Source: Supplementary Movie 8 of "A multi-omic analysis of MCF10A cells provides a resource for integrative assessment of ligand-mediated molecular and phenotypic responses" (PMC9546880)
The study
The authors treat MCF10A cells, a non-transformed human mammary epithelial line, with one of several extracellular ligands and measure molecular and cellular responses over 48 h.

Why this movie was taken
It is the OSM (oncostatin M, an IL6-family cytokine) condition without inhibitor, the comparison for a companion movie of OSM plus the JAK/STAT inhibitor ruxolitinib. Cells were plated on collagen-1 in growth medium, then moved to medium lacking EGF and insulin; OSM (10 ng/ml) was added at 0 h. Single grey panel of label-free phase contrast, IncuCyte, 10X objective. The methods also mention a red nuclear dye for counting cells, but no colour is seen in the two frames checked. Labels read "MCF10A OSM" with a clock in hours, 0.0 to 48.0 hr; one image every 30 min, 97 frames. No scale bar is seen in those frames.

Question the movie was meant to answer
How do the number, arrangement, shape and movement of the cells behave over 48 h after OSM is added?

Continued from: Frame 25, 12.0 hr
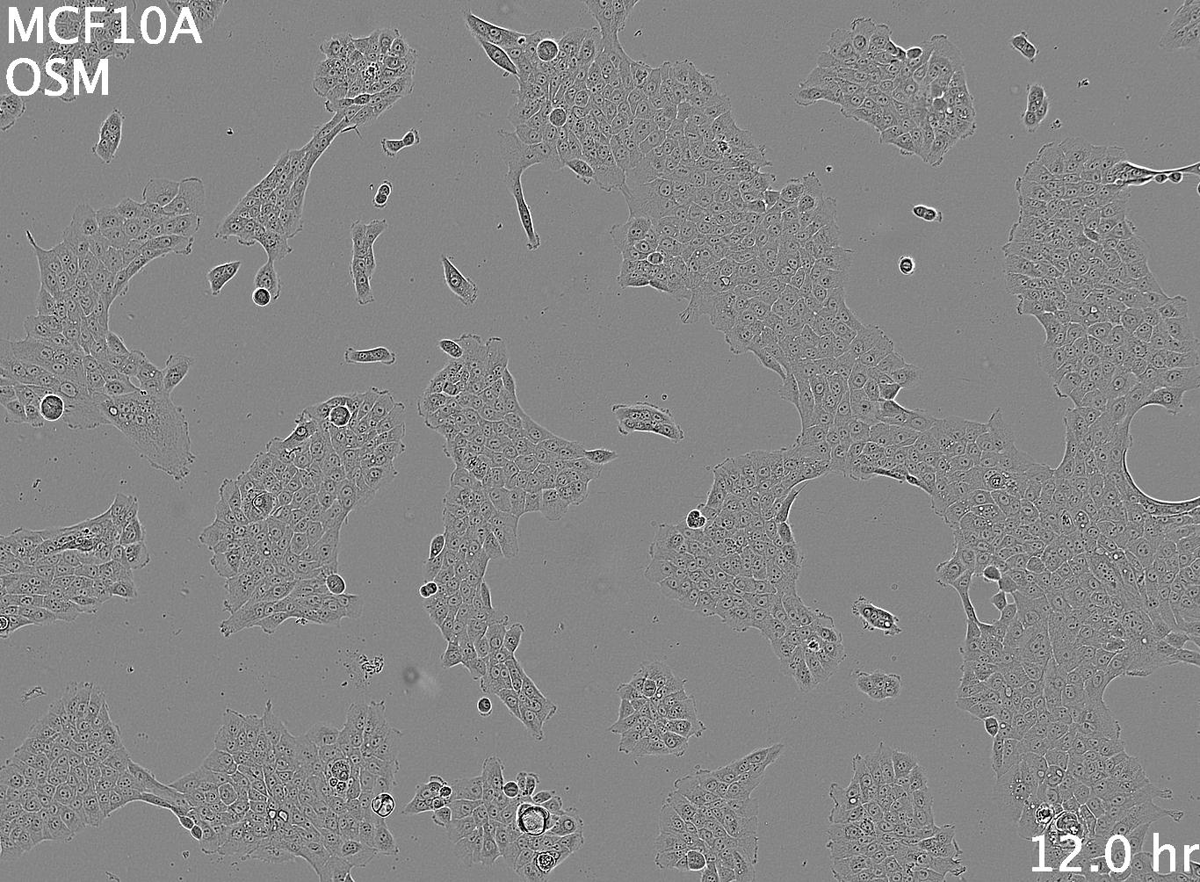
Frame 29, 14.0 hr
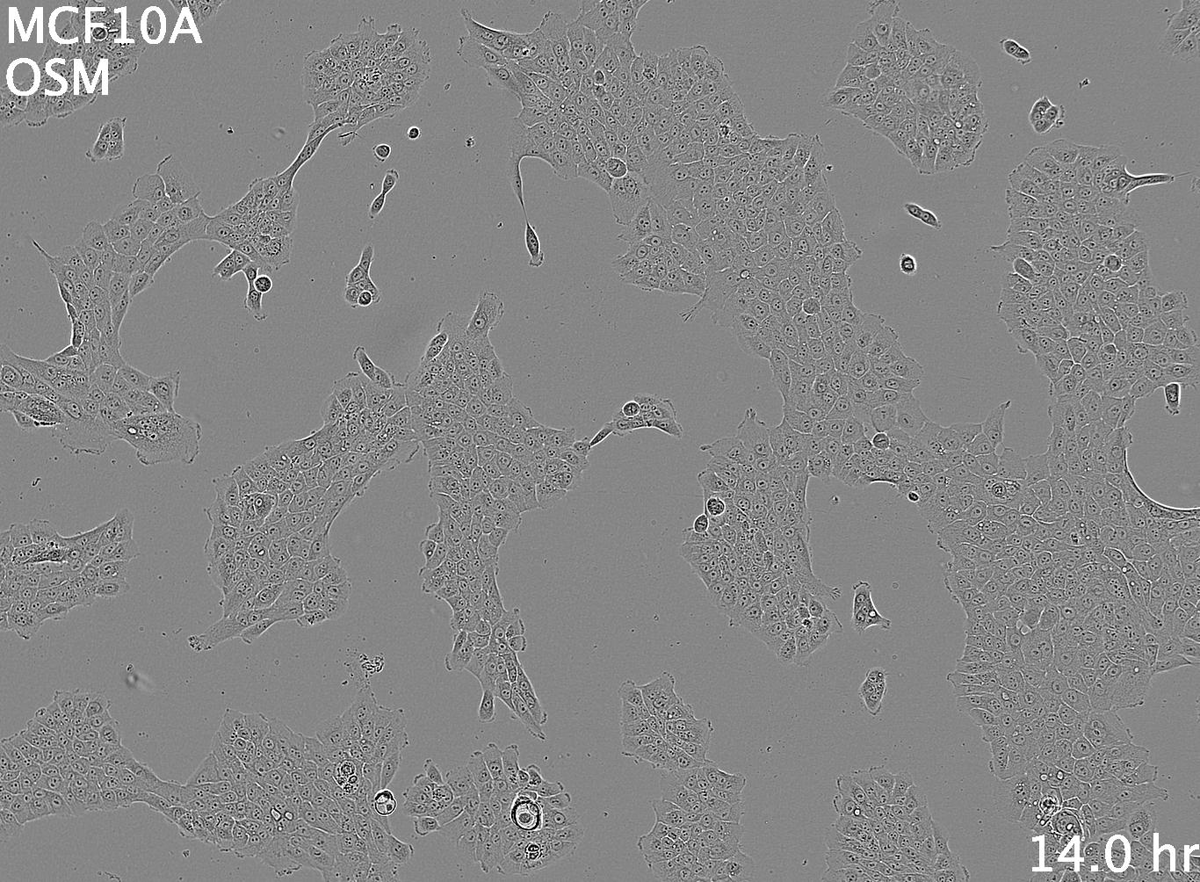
The MCF10A islands are now fusing with one another, as their advancing edges meet and probably seal with cadherin contacts. The upper tip of the left-central island leans toward the central island until their borders touch at 14.0 h. The upper-left strand likewise reaches the left-edge sheet, and the small island below the centre comes up against the one beneath it. A cell linking the compact cluster to the central island is still stretched thin. The gaps in the right-hand sheet's edge close by 13.5 h, so they were temporary.

Single cells are also recruited: an isolated spindle cell rounds at 12.5 h, then spreads onto the central island's top without splitting, showing again that rounding need not mean division. A round cell below the upper-left strand does become a pair at 12.5 h.

The large cell in the left-edge sheet stays round until 13.0 h, then falls into two or more granular pieces at 13.5 h and is flat by 14.0 h. That course fits a slow mitosis in an oversized, perhaps polyploid cell, though incomplete division is possible. The vesicle-filled cell in the left-central island shows no such change. Fusion increases cohesion, but neither OSM's role nor a net rise in cell number is established.

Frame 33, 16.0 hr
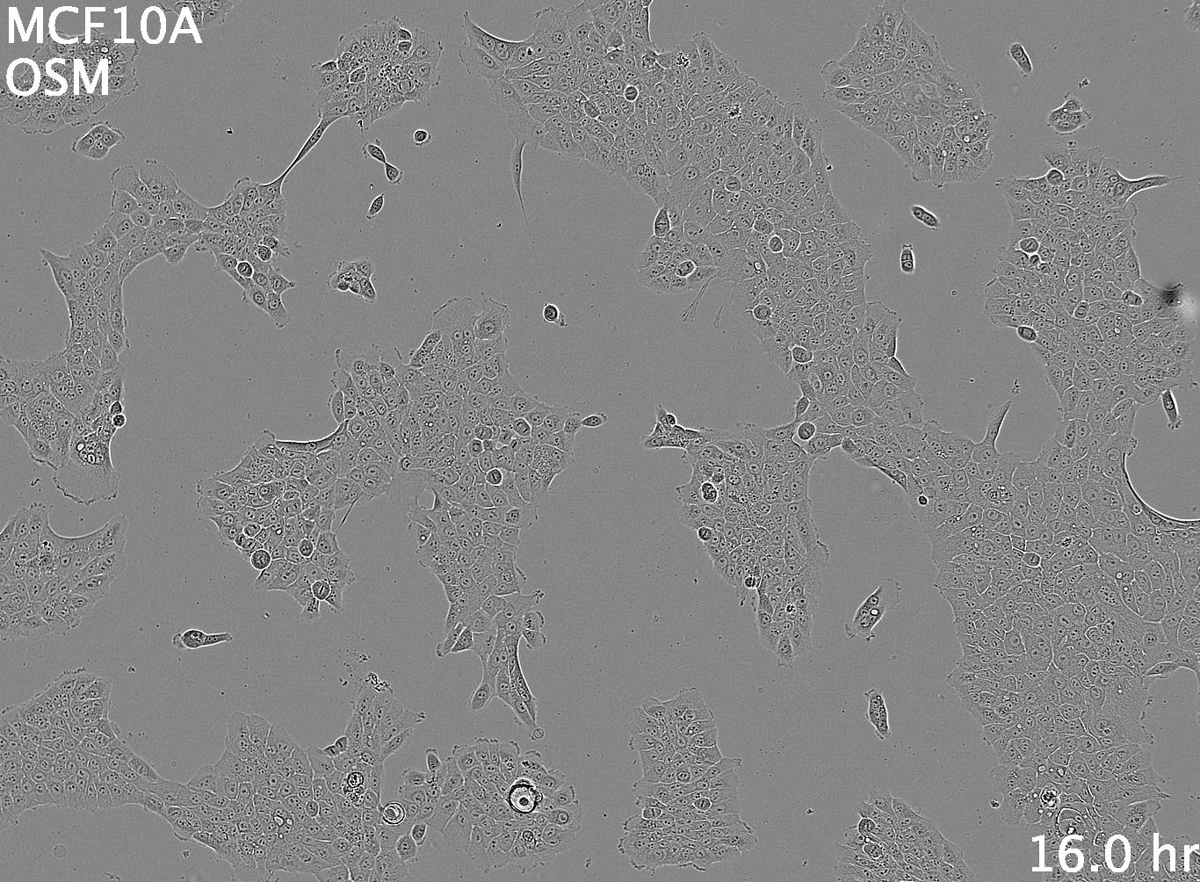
The MCF10A sheets now hold more rounded cells than before, which could be a rise in mitotic entry. One division is clear: a large round cell in the right-hand sheet at 14.5 h becomes two round cells by 15.0 h, and they flatten back into the layer by 15.5 h. Other round cells then appear across the central and right-hand sheets by 16.0 h. If these are mitoses, cells that OSM pushed into the cycle after its addition could be arriving together, but that is a guess. In the left-central island many cells round while the whole island draws in, so contraction or crowding could also explain them.

Tension still breaks thin links. The left-central island's tail snaps off by 16.0 h, and the upper central sheet's trailing cell detaches by 14.5 h and rounds. The compact cluster switches partners, parting from the central island by 15.0 h and docking on the island to its right by 16.0 h. The joined lower islands become one smooth sheet.

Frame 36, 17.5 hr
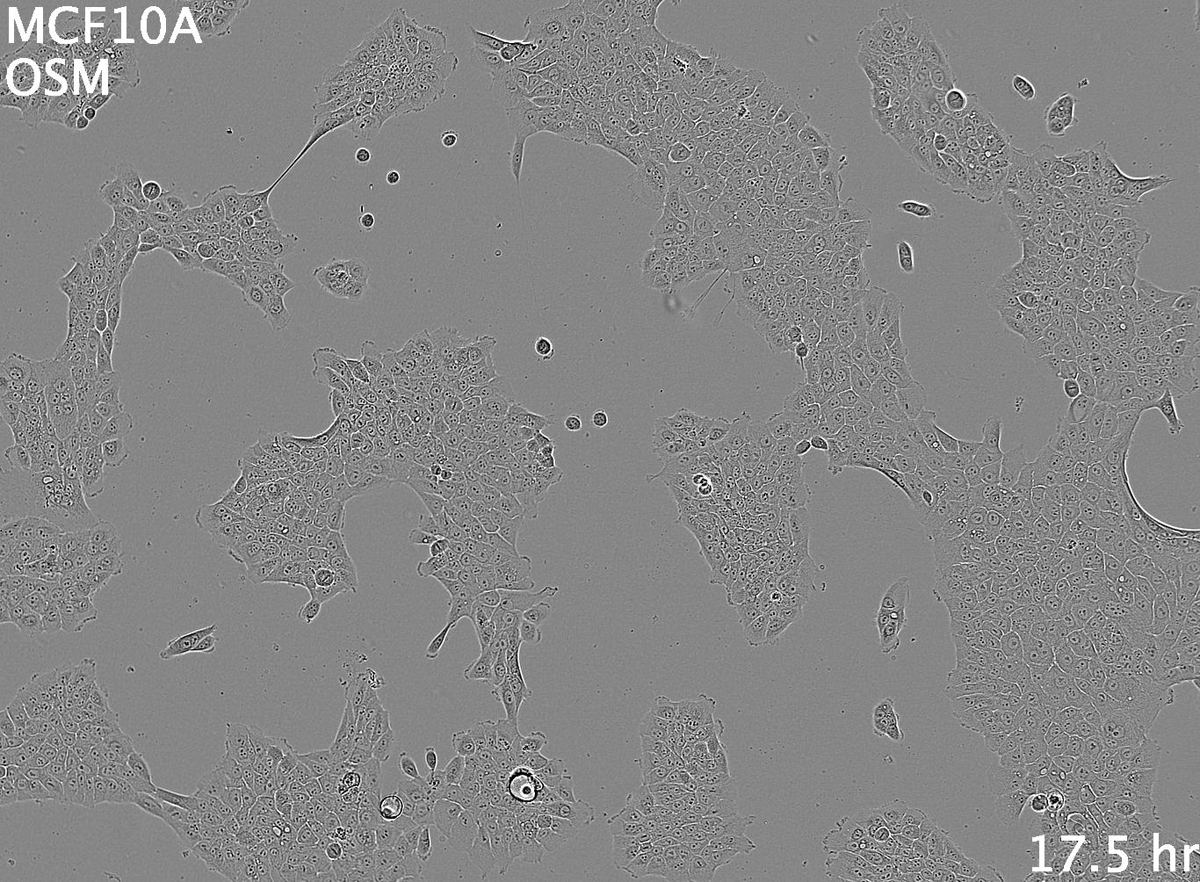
The MCF10A islands are fusing across larger gaps. The upper-right island advances until its border meets the right-hand sheet by 17.0 h, and the two stay joined. The central island's tail reaches the lower island by 17.5 h, and the left-edge sheet appears to touch the group below it. Protrusion followed by cadherin sealing would probably produce this.

Many cells that were round at 16.0 h are flat within one or two half-hour steps. That brevity favours mitosis, and the left-central island now spreads smoothly, so its contraction was temporary. Round cells keep appearing elsewhere, and one at the neck of the right-hand sheet gives way to a close pair by 17.5 h, probably daughters.

Isolated cells behave oppositely. The stretched pair below the upper-left strand separates into two rounded cells, and two edge cells apparently leave the central island and round up. Without neighbours, cells may spread less stably on collagen, though early death is possible. OSM's contribution remains unresolved.

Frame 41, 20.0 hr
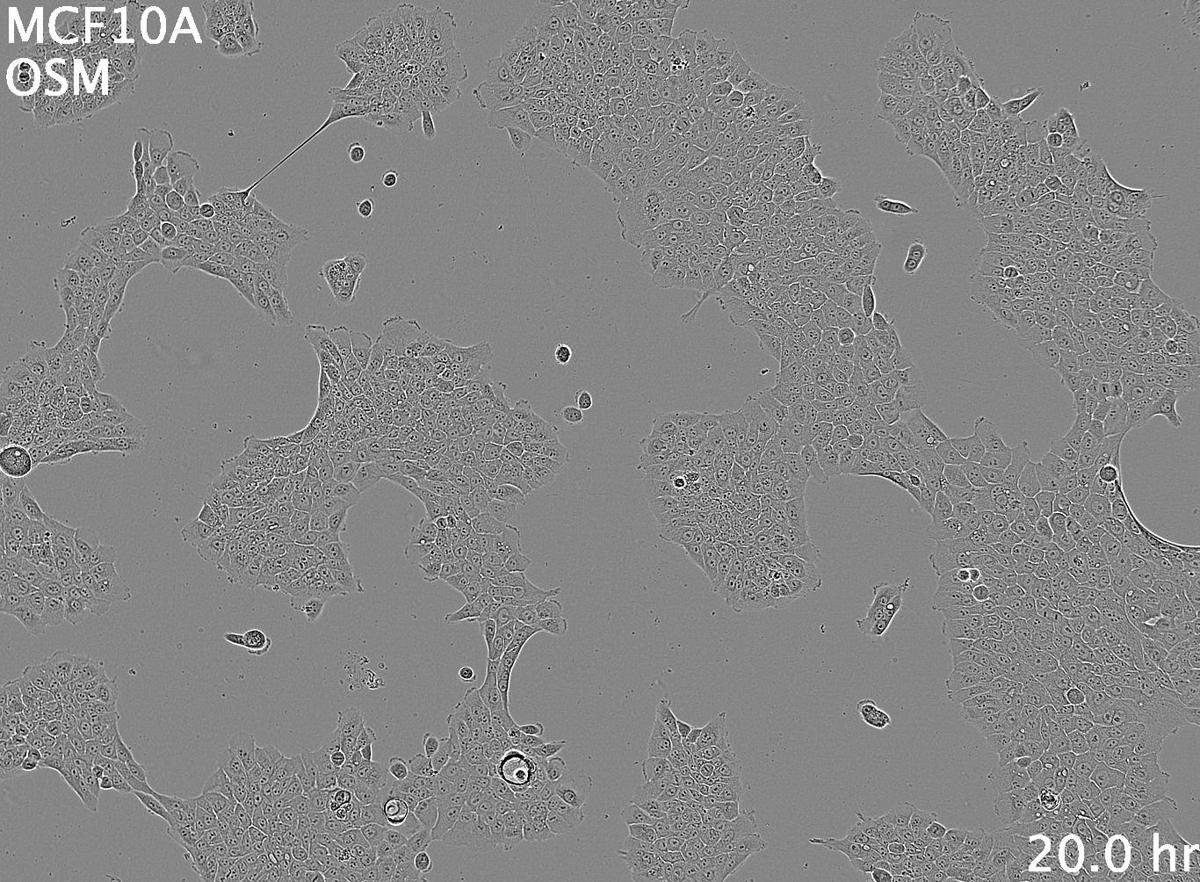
The MCF10A sheets are consolidating their broad contacts while newer or narrower ones fail under pulling, probably because long cadherin borders spread actomyosin tension over many cells. The upper-right island becomes continuous with the right-hand sheet, which by 20.0 h also gains a neighbouring isolated group. In contrast, the left-edge sheet parts from the group below by 19.5 h. One very large, flat, vesicle-laden cell had spanned that gap; it rounds into a sphere by 19.5 h, pulling its edges in and opening the contact. A second large cell in the same sheet rounds from 18.0 h, and several smaller, darker cells lie in its place by 19.5 h, probably its daughters. Such rounding fits mitosis in oversized cells.

The lower-left island's column, which had grown up to the granular remnant lying on the collagen since about 1 h, shortens away from it; the remnant stays put, probably dead material. The cell trailing from the left-central island rounds and detaches by 18.0 h, then is back at the island's edge by 20.0 h without clear division.

Brief rounding continues: cells round at 18.5 h in the left-central island are mostly flat by 19.0 h, consistent with mitosis, though transient contraction remains possible. OSM's share is still unresolved.

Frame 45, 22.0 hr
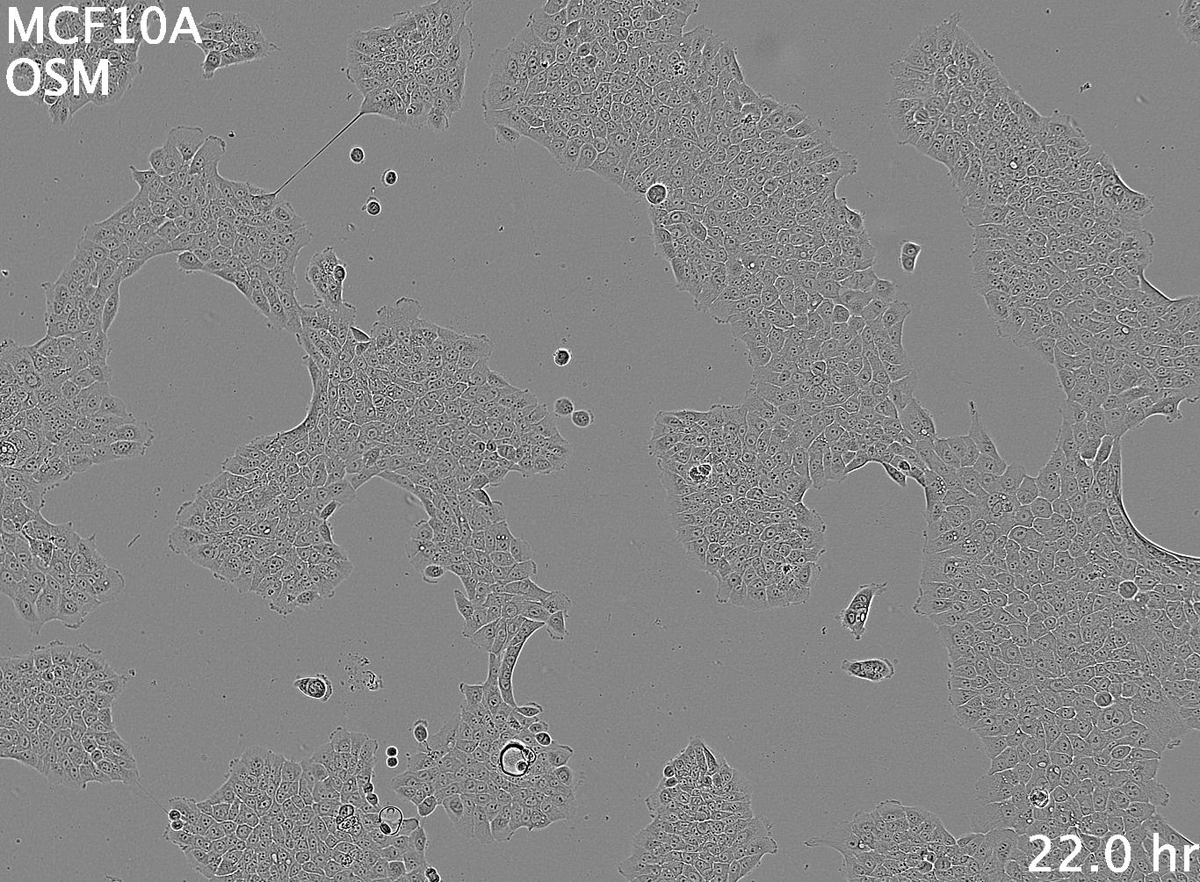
The MCF10A cells are closing gaps while bridges elsewhere thin, so the groups are still exchanging partners. The upper-left strand extends downward until it meets the left-central island, and the small cluster beneath it docks there too by 22.0 h. The left-edge sheet also regains the contact it lost at 19.5 h: small cells span the gap at 20.5 h and a broader junction follows, probably through protrusion and renewed cadherin binding. In contrast, the lower-left bridge gives way by 21.0 h, its two ends recoiling with at most a faint thread between them, and a cleft opens within the lower sheet beside it. The strand's long upper tether also thins, but holds.

Division continues at 22 h: an isolated round cell at that cleft becomes two, and briefly rounded cells in the left-hand islands flatten again, consistent with mitosis.

The very large round cell at the left edge becomes lobed at 21.0 h and spreads back into the layer by 22.0 h, its vesicles gathered in a patch, so its rounding lasted under two hours, as mitosis would. The granular remnant stays inert, as dead material would. OSM's contribution cannot be separated here.

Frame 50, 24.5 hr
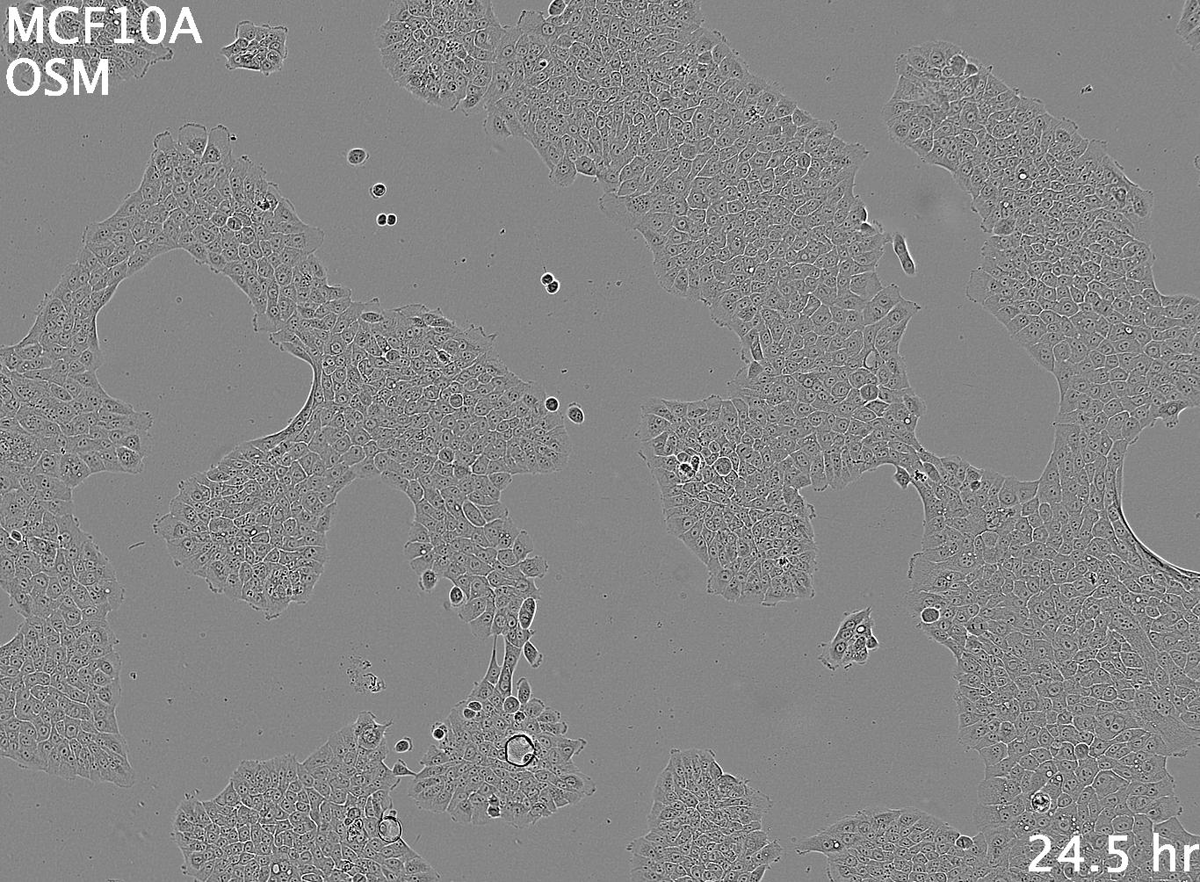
The MCF10A islands are consolidating again, with releases and fusions possibly linked. The upper-left strand's long tether, which held at 22.0 h, is gone by 23.0 h. The freed island rounds off, then meets the upper central sheet by 24.5 h, as though losing an opposing pull let it shift, though its own crawling could suffice. The lowest left-edge group joins the group above by 23.5 h, and two isolated clusters near the right-hand sheet become one compact group. The cluster beside the granular remnant docks on the lower-left island and spreads into its tip. The bridge below the left-central island stays stretched while round cells collect along it.

Division continues a day after EGF and insulin withdrawal. A protruding cell at the right-hand sheet's upper edge retracts, rounds, becomes two by 24.0 h, then flattens; two isolated round cells also become pairs. One of these pairs then shifts several cell widths in half an hour, so it is only loosely attached. This is compatible with OSM supporting growth, but does not prove it.

The lower island's large, clear body persists throughout, so it is a stable vacuole or blister, unlike the dark, oversized cells that round for a few hours and flatten again.

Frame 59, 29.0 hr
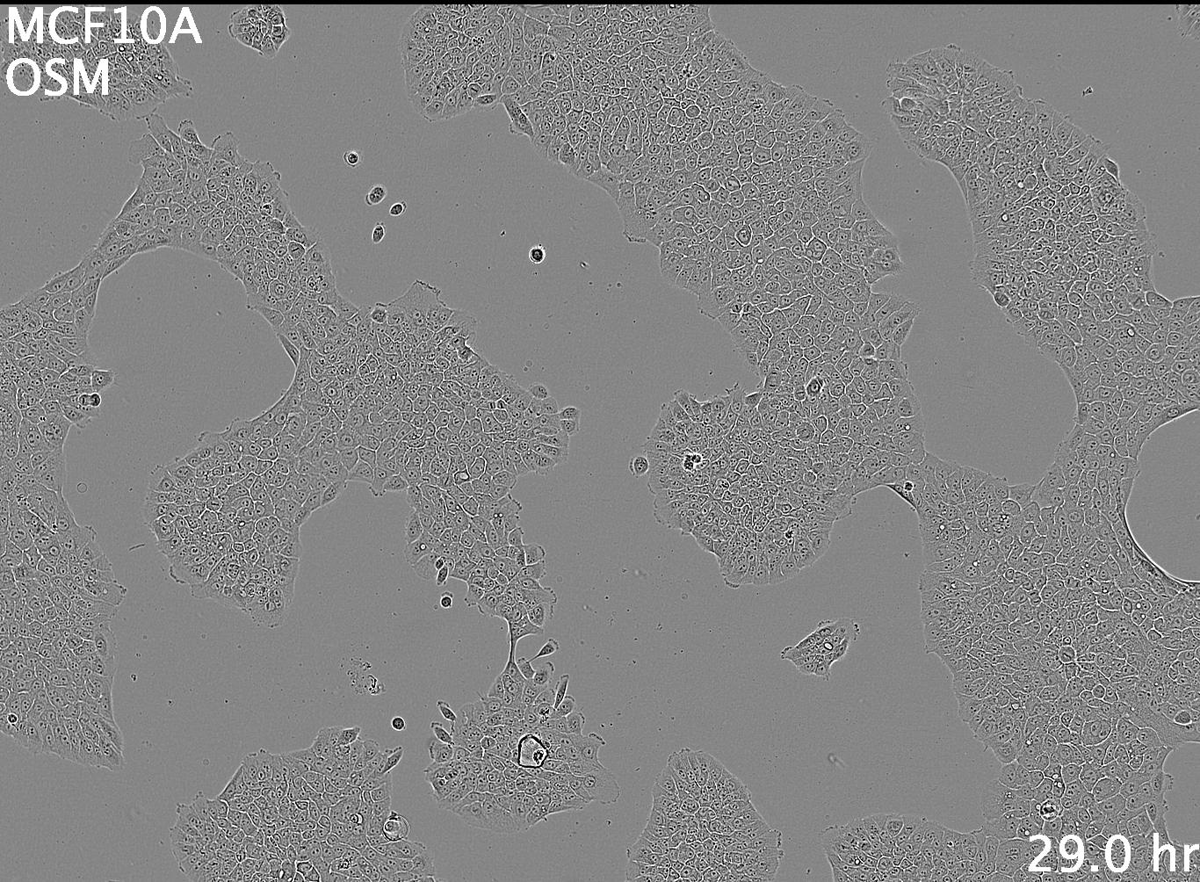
The MCF10A sheets are closing concave edges while their narrow links thin, as expected when cadherin adhesion and actomyosin tension spread across broad borders but concentrate in few-cell bridges. The island that met the upper central sheet now fuses with it, their cleft gone, and the right-central island rounds into a smooth lobe. The bridge below the left-central island loses its parallel strands by 26.0 h and survives as one taut cord. The two lowest-left islands part.

Division still feeds the sheets. Two round cells beside the left-central island each become a pair by 26.0 h and dock on its edge, the later pair only by 29.0 h. A round cell released beside the bridge becomes two by 27.0 h, and the daughters then elongate beside the lower island.

Not every division holds: the loosely attached pair formed at 24.0 h is a single compact body from 25.0 h onward, so failed cytokinesis, engulfment or overlap is possible. OSM's share remains unproven.

